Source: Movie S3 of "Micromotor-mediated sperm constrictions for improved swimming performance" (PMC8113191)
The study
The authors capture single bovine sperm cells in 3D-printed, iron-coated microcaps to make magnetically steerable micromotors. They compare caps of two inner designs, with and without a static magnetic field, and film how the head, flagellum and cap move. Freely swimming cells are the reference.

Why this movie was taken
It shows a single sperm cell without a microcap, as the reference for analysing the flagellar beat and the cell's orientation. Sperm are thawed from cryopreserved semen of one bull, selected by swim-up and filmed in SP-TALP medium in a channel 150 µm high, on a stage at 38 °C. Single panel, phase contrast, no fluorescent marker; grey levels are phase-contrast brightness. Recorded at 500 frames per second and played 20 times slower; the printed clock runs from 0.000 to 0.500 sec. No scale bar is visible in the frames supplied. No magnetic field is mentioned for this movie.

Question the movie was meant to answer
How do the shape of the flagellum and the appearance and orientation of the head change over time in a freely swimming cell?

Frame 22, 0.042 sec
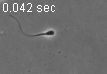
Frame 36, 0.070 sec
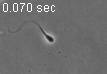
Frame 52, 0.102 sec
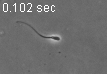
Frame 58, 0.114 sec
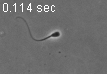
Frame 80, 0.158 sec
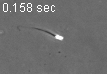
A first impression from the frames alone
The whole pose recurs about every 70 ms with one longer gap near 100 ms, hinting at temporary three-to-one beat-roll locking and a half-beat slip. Seen: a very similar pose (straight midpiece, deep bend behind it, head at its highest lateral excursion) recurs at about 0.042, 0.114, 0.186, 0.256, then about 0.356 (a weaker match), 0.428 and 0.496 sec. Most gaps are near 70 ms; one is near 100 ms. The second to fourth flashes are about 70 ms apart, and each precedes this pose by a nearly constant 25-28 ms; elsewhere the delay shifts. Inference: 72 ms is 1.5 beats, and a half-turn combined with 1.5 beats restores the same projection, so roll may be briefly captured at three beats per full turn and then slip by about half a beat. The notes conclude that roll and beat are unlocked from their averages; intermittent locking would give the same averages. Other flash intervals (57-63 ms) do not fit clean locking, and half a second contains only one candidate slip.

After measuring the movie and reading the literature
Recurring sperm pose without beat and roll locking
In the one freely rolling bull sperm filmed, nearly the same outline returns about every 70 ms with one gap near 96 ms, and a tail beat of about 20.8 per second combined with a roll of about 8.0 per second reproduces this without any locking or slip.

Not testable here: whether locking occurs over many seconds or in other free cells. The movie holds one free cell, half a second, seven poses and eight flashes, and the paper supplies no second free cell at this speed.

The pose recurrence is real in this cell. It falls at 40, 114, 184, 262, 358, 426 and 494 ms: five of six gaps are 68-78 ms and one is 96 ms. The claimed constant delay after the flash holds for two of three flashes.

Temporary three-to-one capture with a half-beat slip is not supported. A beating tail that rolls is seen by the camera as a product of two rhythms, so its angle should carry their difference and their sum. It does, at 12.86 and 28.79 Hz, giving beat 20.82 and roll 7.96 Hz. The head flashes independently give 7.97 Hz. Forcing three-to-one lowers explained variance from 0.90 to 0.63. Two constant rhythms explain 91% of the neck angle and place six of six main peaks within 2 ms, including the long gap, without a slip. This fit is in-sample. In noise-free simulation 93% of unlocked starts give three near-70 ms gaps in a row, but only 45% give two such gaps plus a long one; exact three-to-one never gives the long gap. The phase difference drifts 1.39 cycles, and all four late half-rolls keep drifting by 0.21-0.30 beat.

Evidence on the other side: two of seven half-rolls are slow, the phase difference nearly stands still there, and the fitted beat is slow as well. Chance gives so small a drift at 0.12, 0.29 or 0.015, depending on the model. Rates are not strictly constant: the halves give ratios 2.66 and 2.56, so the bootstrap interval is too narrow. A weak or brief coupling remains possible; its mechanism is untested.

The one captured cell filmed at this speed shows the same two-line product, with equal phase slopes along the tail. Its ratio is 2.88, but three-to-one is only mildly worse (0.818 against 0.871). Whether some published beat rates of captured cells are the lower line is inferred from this one cell and one kymograph, and the published free-cell rate speaks against a general error.

The source paper reports flips and rates; the figures opened (3, 4, S1-S3) and passages read give no phase relation. Figures 1 and 2 were not opened. The principle is in print for human sperm, PMC8249298. What is left is one bovine example and a caution about measuring beat in rolling cells.

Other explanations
1. Intermittent 3:1 capture plus half-beat slip; about 7%. For: 1 shallow stretch, 2 of 7 half-rolls, in which fitted beat and roll are both slow. Chance of so small a drift: 0.12 (independent intervals), 0.29 (permuted intervals), 0.015 (independent flash-timing jitter). The choice was post hoc; the flash residuals wander smoothly (-5.2, 1.4, 7.5, 2.3 ms), so I give the jitter model less weight, but its result is against me. Against: not needed for the gaps; 0 plateaus in the 4 later half-rolls.
2. Roll speed wandering without coupling, added to the two-rhythm account; about even odds as an addition. For: flash gaps 57.6-69.4 ms. Against: using measured roll does not improve the fit (0.903 against 0.912).
3. Near 5:2 locking; about 5%. For: recurrence at 240 ms is as strong as at 72 ms (autocorrelation 0.80 and 0.77). Against: theta minus 2.5 phi drifts 0.36 cycle, though most of that comes by the 4th flash and it is nearly flat afterwards.
4. Tracking, splice or saturation artefact; below 3%. Flashes are saturated, which affects only their timing.
5. A 12.8 Hz beat with its own harmonic; below 3%. Phase-slope ratio 1.08; synthetic harmonic 2.01, synthetic roll product 1.01.

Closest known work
Nearest: PMC8249298 (passages opened): in rolling human sperm a 2D projection contains frequency contributions from rolling and may look non-periodic. Same principle. What is left as new: only a worked bovine example in which the two lines match independent flash timing and the pose-gap sequence follows from them, in one cell.
PMC4354980 (passages opened): mouse rolling synchronised with the beat, one attempted roll per beat; true coupling, different ratio and species, unlike this cell.
PMC8387022 (passages opened): bovine rolling in phase contrast and its dependence on viscosity; no phase relation in the passages returned.
PMC10729817 (passages opened): head rotation direction in human sperm; no locking in the passages returned.
PMC6023239 and PMC3973360 (search abstracts only): alternating roll direction in mouse sperm; lock and slip between two Chlamydomonas flagella.

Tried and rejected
3:1 forced on the fit (free cell 0.63 against 0.90, captured cell 0.818 against 0.871). Locked and unlocked simulations; the noisy unlocked run gave one spurious 24 ms gap and no long gap in that single run, so I rely on the noise-free ensemble, where long gaps are 8% of all gaps. Planar against slightly elliptic beat (0.83 against 0.90-0.91). Flexible beat rate fits better (0.936) with the same overall drift. Harmonic explanation rejected by phase slopes. First tracking script failed on an argument error. The first arc-based angle in Movie S4 had gaps and was replaced by tracing.

